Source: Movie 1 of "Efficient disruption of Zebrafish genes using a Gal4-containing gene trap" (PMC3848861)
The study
The authors built a Tol2 transposon gene trap, GBT-B1, that carries a splice acceptor, Gal4-VP16 without its own start codon, and a UAS:eGFP reporter. They inserted it at random in the zebrafish genome, identified the trapped genes, and incrossed carriers to examine homozygous fish.

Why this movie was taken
It documents the behaviour when touched of fish homozygous for nsfa(tpl6), a trap insertion in the first intron of nsfa. Four larvae are seen together in one field in ordinary transmitted light; no fluorescent marker is shown. The caption names only homozygotes; the larvae are not labelled, so it is unsure whether all four are homozygous or some are siblings. The age is not stated for the movie (a related still figure refers to 6 days post fertilization). The touching tool, frame interval, playback speed and scale are not given. The file has 1150 frames, of which only about 290 are distinct, so many are repeats.

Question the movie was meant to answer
How do larvae with this nsfa insertion respond to touch, and do the individuals in the field differ?

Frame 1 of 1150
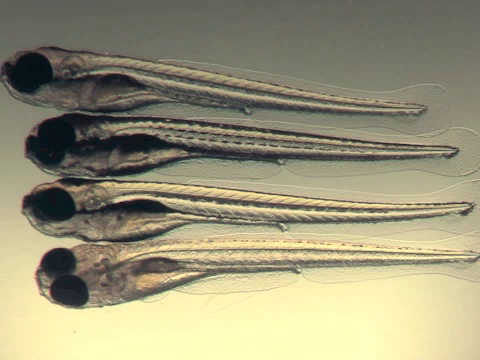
The system is the touch-escape circuit of larval zebrafish. Skin touch normally excites trigeminal neurons in the head or Rohon-Beard and dorsal root ganglion neurons in the trunk. These drive hindbrain and spinal neurons, then motor neurons, and the trunk muscle bends the body within milliseconds before swimming begins. Most of these relays depend on vesicle release. NSF is the ATPase that pulls apart used SNARE complexes so they can support further fusion, so losing it should starve synapses of release-ready SNAREs. Leftover maternal product, the paralogue nsfb or some normal splicing around the trap could spare part of the function. Touch will test how much transmission remains.

All four larvae lie straight and uncurled, three on their sides and the lowest rolled so that both eyes show. Their eyes, ears, guts, chevron-shaped muscle segments and fin folds are well formed, so any weak response need not reflect a grossly malformed body. None shows an obvious gas-filled swim bladder, which may explain the side-lying posture, though anaesthetic or handling could too. Dark pigment is heaviest in the second larva and lightest in the lowest, but genotype cannot be read from that. No probe is visible, and one frame cannot separate rest from paralysis.

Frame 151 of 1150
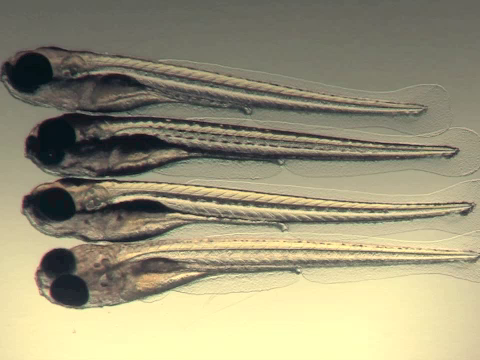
All four larvae stay motionless: no trunk bends, no tail flicks, no eye or jaw movement stands out, and none turns upright. No probe has touched them, so this is a baseline and not yet a failed touch response.

The stillness says that spinal motor circuits are not producing visible spontaneous swimming, and that balance reflexes are not correcting the posture. In healthy larvae of about this age, otolith-driven vestibular signals normally keep the back up, and short swim bouts usually recur within seconds. Here at least the third larva has otoliths visible in its ear but stays on its side. Weak synaptic release after NSF loss could probably explain both, as could anaesthetic, a lack of buoyancy or close confinement. The real duration is unknown and many frames are repeats, so the pause may be too short to count as abnormal. The larvae do not yet differ in behaviour.

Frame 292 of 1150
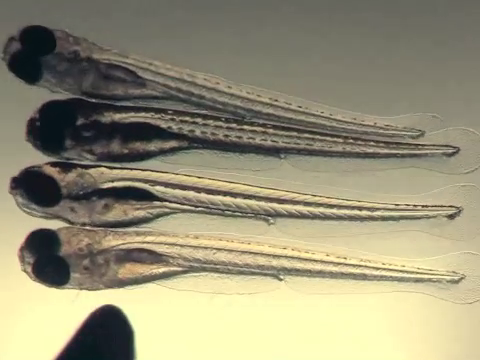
The lowest larva has now been pressed on the belly just behind its head, and no larva has escaped, though the third gives a brief candidate twitch. As the probe meets the belly, all four heads swing back-ward, away from it, and the lowest and top larvae's tails swing the opposite way. Bodies turning together like this suggest force or water flow passing from one larva to the next. A healthy larva touched there would typically make a deep C-bend and dart off.

The third larva does not stay straight throughout. Its tail briefly curls back-ward, toward the same side as its head moves, then whips belly-ward and straightens while the body slides snout-ward by less than half an eye's width. The probe advances only slightly at that instant, so a weak contraction is possible. But the curl runs toward the back, whereas escape bends are sideways, no second beat follows, and the lowest larva slides snout-ward too, so a knock from that moving neighbour or a surge of water could explain it. The top larva rolls until both eyes show, probably by tipping.

If skin touch was strong enough, the block could lie at sensory, hindbrain or neuromuscular synapses, as expected with NSF loss, but anaesthetic would look the same.

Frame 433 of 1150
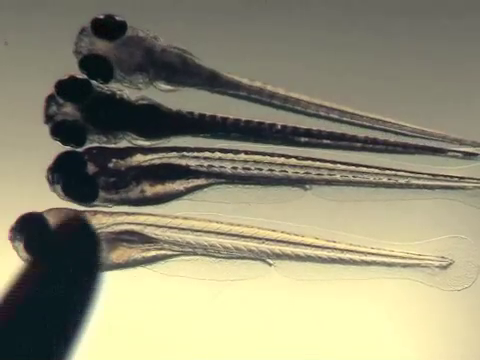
The larvae are still failing to produce visible escapes, although the probe now presses directly on several heads and moves them instead. Two pushes behind the lowest larva's head first tilt all four away together, heads leading. The second larva's tail lags, then blurs belly-ward into line, as drag on a passive body would produce. The probe then meets the snouts of the third larva, the second larva twice, and later the top one, and each slides tail-first or turns aside with a nearly straight trunk. A larva that swims goes head-first, normally after a sharp turn, so backward travel favours pushing over muscle power and strengthens the earlier passive reading of the shared turns.

The second and top larvae now show both eyes widely spaced. Vestibular righting is possible, but these rolls accompany the displacements, so tipping is more likely. The lowest larva, now back on its side, barely changes as the probe overlies its head, although touch cannot be separated from overlap here. The snout is supplied by trigeminal neurons, so weak transmission somewhere between skin and muscle would fit NSF loss, but so would anaesthesia, and brief twitches could be missed. No individual clearly responds differently yet.

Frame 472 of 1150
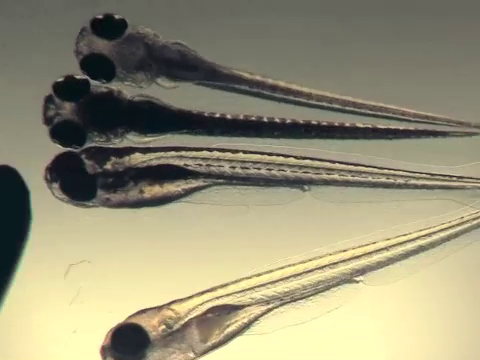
The lowest larva now gives the best hint so far of a muscle response. It lies still while the probe withdraws from over its head and approaches its snout. Then, with the probe against or very near the snout, its body swings round: the head moves belly-ward, the tail sweeps past its neighbours, and the trunk curves with the tail blurred by speed. Drag on a passively turning body should make the tail lag, but here it bends into the sweep, so a brief contraction is plausible.

The evidence is mixed. The larva still travels tail-first, as if pushed, and the bend runs toward its back, whereas escape bends are sideways. It ends straight, with no visible swimming. If active, the response would mean some touch-to-muscle transmission survives, perhaps too little to sustain a swim, and would argue against complete paralysis. The top and second larvae's tails shift while their heads barely move, probably from contact or water flow; the third hardly changes, but it was not clearly touched.

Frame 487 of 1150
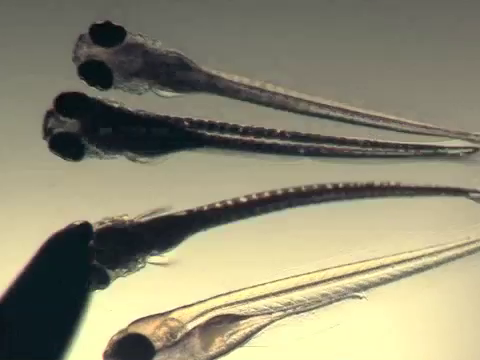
The third larva is now pressed again on the head, and it shows at most a weak response. It stays still while the probe waits ahead of its snout. Once pressed, its head shifts belly-ward and the larva rolls off its side, bowing its trunk gently with a pectoral fin projecting on each side.

With the body rolled, this bow is roughly sideways, the plane in which escape bends occur, so partial muscle contraction is possible. Pushing explains it better: the head moves the way the probe sweeps and stays against it, while the tail trails. A brisk escape would normally bend the head away and break contact. Fin spreading could be active or a result of the roll.

This failure to break away fits weakened transmission after NSF loss, but does not locate the block or exclude anaesthesia. The second larva rolls and drifts the same way, probably in the disturbed water, while the lowest barely moves.

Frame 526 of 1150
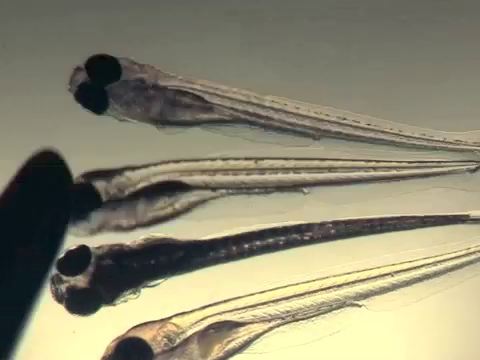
The second larva is now pressed on the head again, and it still fails to escape. Its head swings belly-ward toward the third larva while its tail shifts much less, and the trunk stays nearly straight with no C-bend. It remains against the probe, as expected for a pushed body.

Before that, the third larva's gentle bow outlasts the first contact, deepens when the probe presses its head belly-ward a second time, and eases as that push ends. A bow that grows and relaxes with the push is better explained by deformation, with drag or support from the medium holding what remains, than by a single escape twitch, although sustained muscle tone is possible. This second press also evokes no swimming.

The top and second larvae begin rolling back toward their sides around the time the third is pressed and before the second is, which weakens vestibular righting as the cause of their earlier both-eyes view. Repeated head contact without a clear escape fits impaired transmission after NSF loss, but anaesthesia remains untested. The second larva's side also looks much paler than its back, so my earlier pigment comparison partly reflected roll.

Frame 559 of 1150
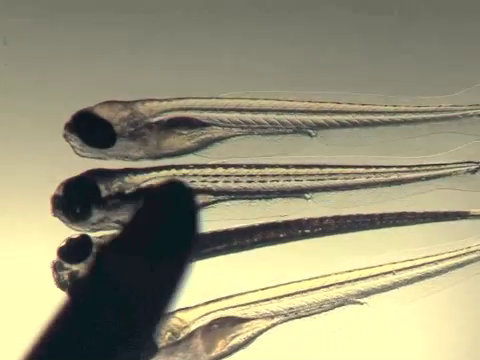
The top larva is pressed on the head again and still fails to escape, as the other three have. It stays still while the probe rests at its snout. It then turns as a nearly straight rod when the probe sweeps belly-ward: its head follows the probe while its tail swings the opposite way, away from the second larva. A C-bend would fold head and tail toward the same side. This pivot is what a pushed body stiffened by its notochord should do.

The larva also rolls onto its side during the push and stays there once the probe leaves, further evidence that these rolls are passive tipping, not righting. The second and third larvae barely move as the probe passes over their heads and then their trunks. Trunk touch would recruit spinal sensory neurons, bypassing the trigeminal route, but contact is uncertain. Weak transmission after NSF loss remains plausible, though brief twitches could be missed and anaesthesia is not excluded.

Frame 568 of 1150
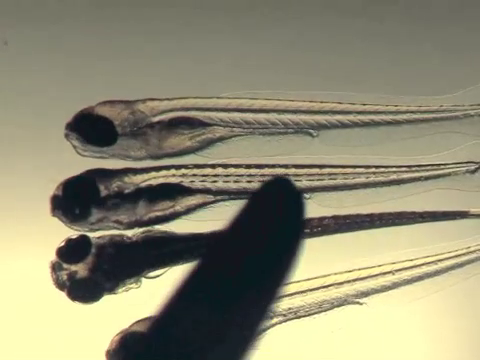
The larvae stay inactive as the probe moves tailward across the second, third and lowest trunks. No trunk bends, no tail flicks, and the third larva's exposed pectoral fin does not visibly beat. Even the bodies being crossed keep their positions, so the probe is probably passing above them with little force. This is therefore weak evidence about the spinal touch route: Rohon-Beard or dorsal root ganglion neurons may not have been stimulated at all.

The passage does show that nearby motion alone evokes no visible movement. In healthy larvae, water flow detected by lateral-line hair cells, or a sudden shadow, can sometimes trigger swimming. Those pathways also depend on vesicle release, so silence would fit NSF loss, but the stimulus may simply be too weak, and anaesthesia remains possible. The contrast with the earlier displacements supports reading them as mostly mechanical: these larvae move when apparently pushed and stay put otherwise. No difference between individuals emerges.

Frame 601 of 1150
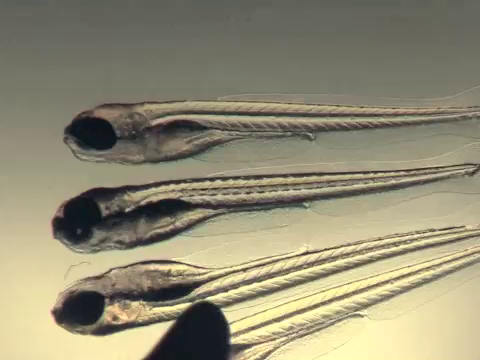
The third larva now probably receives a real touch on the front trunk, just behind the head, and it rolls over without escaping. It stays still while the probe comes to rest across its back. As the probe withdraws toward the lowest larva, the body turns from back-up onto its side, with the belly now facing the second larva, opposite to the way it first lay. Dragging the upper surface would carry the back along with the probe and turn the belly this way, so passive rolling explains it best. The trunk stays nearly straight, without a C-bend or swim.

This is better evidence than the earlier passage that trunk touch, which can recruit spinal sensory neurons, also evokes no clear escape. Weak transmission after NSF loss could explain that, but a brief twitch during the fast roll or anaesthesia remains possible. The second larva's head swings the same way, probably carried by contact or disturbed water; the others shift only slightly.

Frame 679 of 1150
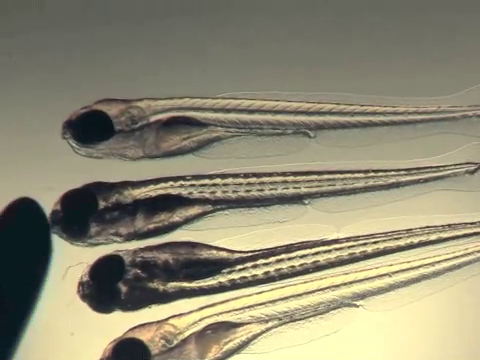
The third larva at first keeps rolling with no probe against it. Its back turns gradually upward and the roll slows as it goes, as an unstable body settling after being flipped would do. Vestibular righting is possible, which would require some surviving hair-cell-to-muscle transmission, but the trunk stays straight with no visible tail beat. This softens my earlier statement that the larvae move when pushed and otherwise stay put. The roll then takes one sudden further step just as the lowest larva's head jerks back-ward, with the probe tip beside that larva's belly, so this last part was probably passed on from a pushed neighbour.

The probe next presses the third larva's snout, and the larva slides tail-first along its own axis and rolls further, showing both eyes. Contact is clear here, and the backward slide with a straight trunk again looks like pushing, with no C-bend or swim. The probe then meets or nearly meets the second larva's snout, and that larva scarcely moves. Weak transmission after NSF loss still fits, but it is too early to call this latest approach a failed touch.

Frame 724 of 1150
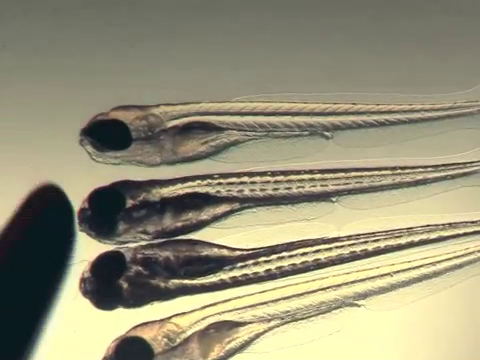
The second and top larvae have now each been prodded on the snout, and neither launches an escape. The second larva slides tail-first by about two-thirds of an eye's width, then stays where it was left as the probe backs off. This settles the approach I left open: it was probably a real touch. The top larva lies still until the probe reaches its snout, then also moves backward by about half an eye's width, its head tipping slightly belly-ward. Both trunks stay straight, as expected if force passes along a passive, notochord-stiffened body.

A C-bend could fall between frames, but the swimming that normally follows should carry a larva away, and neither goes anywhere except backward. The snout is densely supplied by trigeminal neurons, so weak stimulation is a poorer excuse here. Failed transmission after NSF loss fits. Habituation to repeated touch could contribute, though the first contacts failed too, and anaesthesia remains possible. The third and lowest larvae barely move. The probe has returned close to the second larva's snout, without a visible response yet.

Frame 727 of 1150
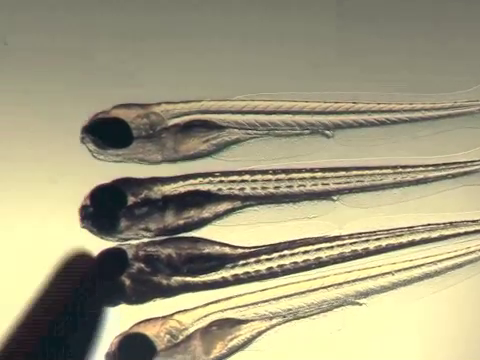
The third larva's snout is now the one being prodded, and its head gives way slightly without an escape so far. The probe has swept from the second larva to overlap the third's snout. The third larva's head shifts a little tail-first and toward the second larva, while its trunk stays straight and its tail keeps its place. That shift roughly follows the direction in which the probe points, so pushing explains it well. A small active turn away from the touch cannot be excluded, but there is no C-bend.

The second larva stays almost in place as the probe leaves, so that close approach evoked no visible flight. It and the other two move back by only a trace, probably with the disturbed water.

Weak transmission after NSF loss remains plausible, but this interval may hold only one or two distinct images. It is too early to score the third larva's response to this touch.

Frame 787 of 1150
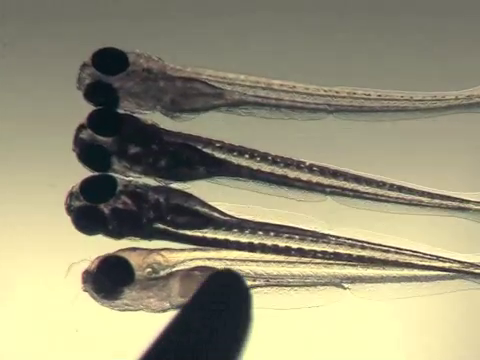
The third larva does not escape from the snout touch I left open: once the probe leaves, it lies almost where it was, with a straight trunk. A brief twitch could still have been missed.

The probe then pushes the lowest larva's belly twice, just behind the head, and each time the heads swing back-ward while most tails turn the other way. The first push lifts the lowest larva's head most, rolls the second and third until both eyes show, and moves the top least; the second push turns all four and tips the top as well. Movement that starts at the touched larva and weakens with distance is what force passed through crowded heads should give. The upper three end with both eyes showing, while the touched lowest larva stays on its side, so shared righting is less likely than tipping.

The second larva bends mid-swing, but its blurred tail lags behind the turn and then straightens. That is what drag does to a flexible passive body; an escape would add a C-bend and swimming. The probe finally overlies the lowest larva's belly without visible response, though contact is uncertain. Weak transmission after NSF loss still fits, as does anaesthesia.

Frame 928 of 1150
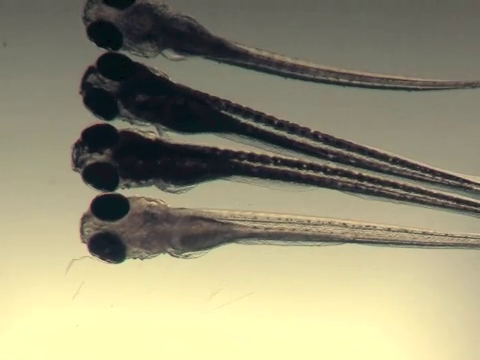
The third larva's trunk is now prodded repeatedly from the side, and it still does not escape. The probe first lies across the lowest trunk, which hardly moves, with its tip at the third larva's flank. Over several presses the third larva rolls back-up and its trunk bows around the tip, straightening each time the tip withdraws. The stronger presses carry the upper three away together and leave the top larva with a lasting gentle curve, unlike a brief escape twitch. Bending centred on the tip is passive deformation. Trunk skin can engage spinal sensory neurons, so this is a fair trunk-touch test, and no C-bend or swim follows.

The lowest larva is then pushed on the belly, slides back-ward against the third, and rolls until both eyes show. Further presses on its trunk shift it a little and nothing more. Weak transmission after NSF loss still fits, though anaesthesia or missed twitches remain possible.

Roll does not fully explain the pigment difference: with all four showing both eyes, the second and third remain darker. Published nsf mutants stay dark on a white background because their melanin remains dispersed [PMC2715394], which the darker pair resembles. That does not assign genotype, and no touch response separates the darker pair from the paler pair.

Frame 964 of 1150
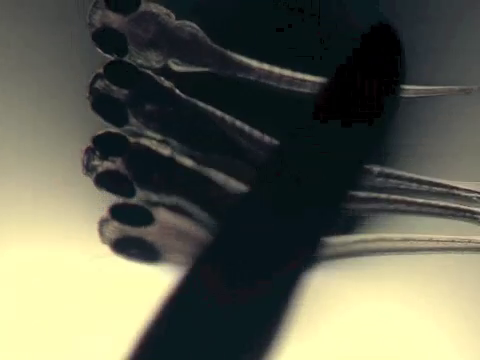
The larvae first rest without any visible swim, tail flick or fin beat, then the probe returns, and nothing yet counts as an escape. The top larva holds its gentle curve throughout the rest, which supports a passive posture rather than a twitch, since an escape contraction normally relaxes quickly.

As the probe comes in beside the lowest larva, its trunk seems to bow, and once the probe lies across all four trunks, every head appears tilted and shifted tailward, most in the lowest. The water surface, dimpled by an out-of-focus probe, probably bends the light enough to produce much of this, so I would not read it as muscle contraction. Pushing may add to it. Small shared shifts in my earlier notes could be partly optical too, but not those that persisted after the probe left.

The heads remain beside the probe and the visible tails stay nearly in place. Healthy larvae can also startle to sudden dimming; none darts off here, but the hidden trunks and uncertain contact make this weak evidence for failed transmission.

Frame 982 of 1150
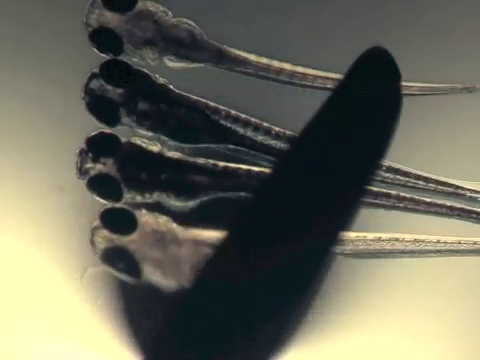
The larvae still make no escape as the probe settles over their trunks, and most of their apparent bending now disappears. As the probe comes into focus, all four heads shift slightly snout-ward together, the lowest larva's bowed trunk edge straightens, and the second and third trunks line up with their tails again. Recovery shared by all four bodies, with the tails nearly still, supports my earlier reading that the water surface was bending the light, not that muscle was contracting.

The lowest larva's eyes also look farther apart and its belly bulges more to one side. Some roll or pressure may add to the fading distortion, since a second dark arm, perhaps of the same tool, arrives beside its belly. It does not pull away, and no tail beats. If the arm has touched, trunk sensory input again fails to produce swimming, as expected with weak transmission after NSF loss, but contact is not clear and anaesthesia remains possible.

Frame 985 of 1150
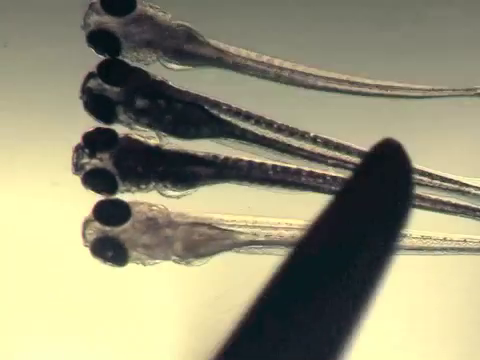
The larvae still produce no escape as the probe draws back tailward, and what looked like bending and swelling now vanishes. The lowest larva's belly bulge disappears almost at once, its eyes come slightly closer together and its gut and fin fold regain their normal outline. All four heads also end a little farther snout-ward, most in the lowest and least in the top. Such rapid, graded recovery with nearly still tails fits the water surface flattening, not four trunks relaxing together.

The second dark arm fades with that distortion, so it was probably a shadow or distorted image of the probe, and my suggestion that it might have touched the belly loses support.

The top larva keeps its gentle curve, and no C-bend or tail beat follows as the probe crosses the rear bodies. Contact is uncertain, so this silence adds little evidence for failed transmission after NSF loss, and the larvae still do not differ in response.

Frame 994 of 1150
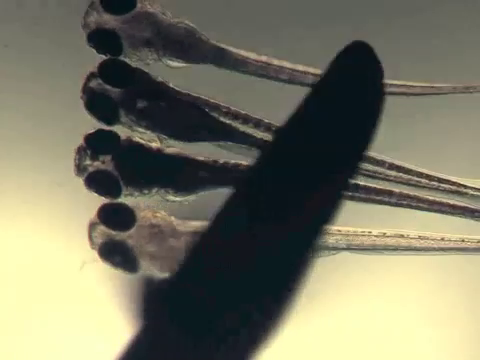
The larvae still do not flee as the probe sweeps headward again and crosses all four trunks, now reaching the top larva's tail. That tail is the newest response candidate: as the tip arrives, the trunk shifts slightly away from the second larva and its long-held curve flattens, while the head stays put. The movement is sideways, so weak muscle contraction is possible, but it follows the probe's advance and involves no opposing bend or tail beat. A push or bending of light at the disturbed water surface explains it more simply.

The heads again appear displaced tailward in a graded way, most in the lowest larva and hardly at all in the top, and the second dark arm returns with that shift. This repeat strengthens the optical reading over four coordinated contractions. If the tail was touched, spinal sensory input again produced no visible swim, compatible with poor vesicle release after NSF loss, but contact remains uncertain and anaesthesia untested.

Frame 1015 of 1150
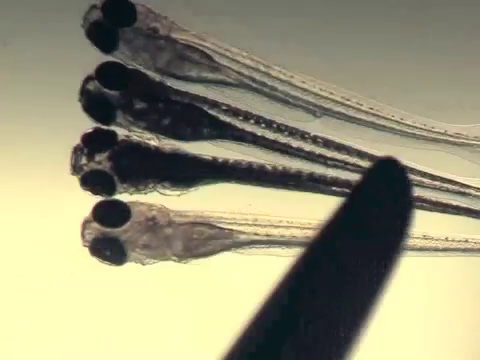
The top larva has now almost certainly been touched on the tail, and it lets itself be moved without escaping. Its curve returns as the probe withdraws and flattens as it comes back, which weakens the muscle reading of the earlier flattening. On the next withdrawal the tail blurs and sweeps with the tip toward the second larva, and the body rolls onto its side, belly facing that neighbour. The head hardly moves.

A tail flick could also blur, but this one follows the probe, stays displaced after the tip clears it, and leads to no swimming. The remaining gentle bend now runs toward the back, not sideways, so a sustained one-sided contraction fits poorly.

Tail skin is served by spinal sensory neurons, so this makes the missing trunk response more convincing. Failed transmission after NSF loss fits; anaesthesia also could. The lowest larva's head shifts come and go with the second dark arm, again mostly optical.

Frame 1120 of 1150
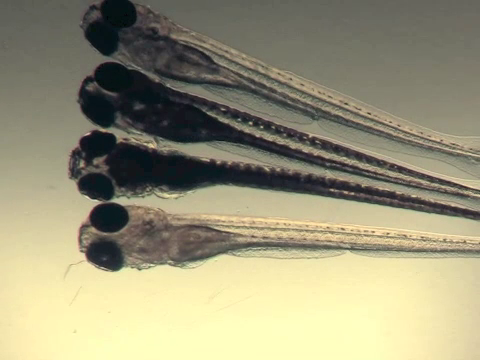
The larvae lie quiet once the probe has gone: no tail beats, fin strokes, eye turns or righting follow, and all four keep both eyes showing. Their small shifts, including the top larva's tail moving belly-ward and its back-ward bend easing, fall almost entirely around the probe's departure. The lowest larva's fin fold regains its full outline shortly afterward, then everything holds still. That timing fits release of pushed bodies and a settling water surface, not delayed swimming.

Repeated touches to head, trunk and tail have therefore produced no unmistakable escape here, and the darker and paler pairs do not separate by behaviour. Clear, well-outlined muscle and fin tissue argues against gross degeneration as the cause. Poor SNARE recycling after NSF loss could weaken sensory, central or neuromuscular synapses, but the movie cannot locate the block. It also lacks an identified responsive sibling, so anaesthesia remains open, and brief twitches could have been missed.

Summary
Touch normally excites trigeminal or spinal sensory neurons, which drive hindbrain and spinal circuits, motor neurons and muscle to produce a fast bend, then swimming. NSF separates used SNARE complexes so that vesicle release can continue, making these synapses likely targets of its loss.

The larvae lay still without swimming through frame 151. A push on the lowest larva's belly by 292 turned all four, with a brief back-ward tail curl in the third (285). Snouts of the third, second and top larvae were pressed by 433. The lowest larva's curved, blurred swing by 472 was the best candidate contraction, but it travelled tail-first. Head contact again moved the third larva by 487, the second by 526 and the top by 559; snout prods followed through 727. Trunk contacts (601, and repeated presses on the third and then the lowest by 928) and tail contact (1015) also produced no clear escape. Bodies mostly pivoted, rolled or slid with the probe, and the third larva's trunk bowed around the tip and straightened when it left, as passive, notochord-stiffened bodies should. Apparent bends at 964–994 were largely optical, from a disturbed water surface. By 1120 all four lay quiet, both eyes showing.

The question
The movie answers this partly. No larva makes an unmistakable C-bend or swims away after touches to head, belly, trunk or tail; frames 433, 487, 526, 559, 724, 928 and 1015 show this best. In the study's companion movie, an embryo of a different trap line swims, tail blurring, around the time of probing, so a swim bout is recognisable in this kind of film. Most movement here is passive, although the curl at 285 and the swing by 472 could include weak contractions, and brief twitches could be missed. I saw no consistent difference between individuals in response, including between the darker and paler pairs, but they were not touched equally.

Severely reduced touch response fits weakened transmission after nsfa disruption. In earlier work nsf mutants had a listless startle and became paralysed [PMC2715394], with largely normal motility at 2 days giving way to paralysis between 3 and 5 days [PMC3207842]. The movie alone cannot establish that cause: genotypes are unlabelled, anaesthesia is not excluded, and there is no identified responsive sibling or measured timing.

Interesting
First, the second and third larvae are darker than the other two, even with all four showing both eyes (928, 1120). Published nsf mutants stay dark on a white background from dispersed melanin [PMC2715394], so the darker pair resembles them, while the paler pair is equally unresponsive. The trait may vary among homozygotes, or the paler larvae may be something else, such as anaesthetised siblings. The difference is fairly certain, its cause is not. Genotyping each larva, then testing light adaptation and melanophore responses to hormone, would separate these.

Second, no gas-filled swim bladder is obvious in side views (1, 559, 679), matching published nsf mutants [PMC2715394]. Failed inflation could follow from not swimming to the surface for air, and could contribute to poor posture. Confidence is moderate for absence, low for cause, since age is unknown. Imaging staged, genotyped siblings with and without surface access would test it.

Third, the third larva's tail curl (285), the lowest larva's swing (by 472) and the third's slow roll without the probe (603–629) may reveal residual motor or vestibular function. Confidence is low because knocks, drag and settling could explain them. High-speed video with motor-nerve recordings and direct muscle stimulation, then nsfa rescue, could locate any block.

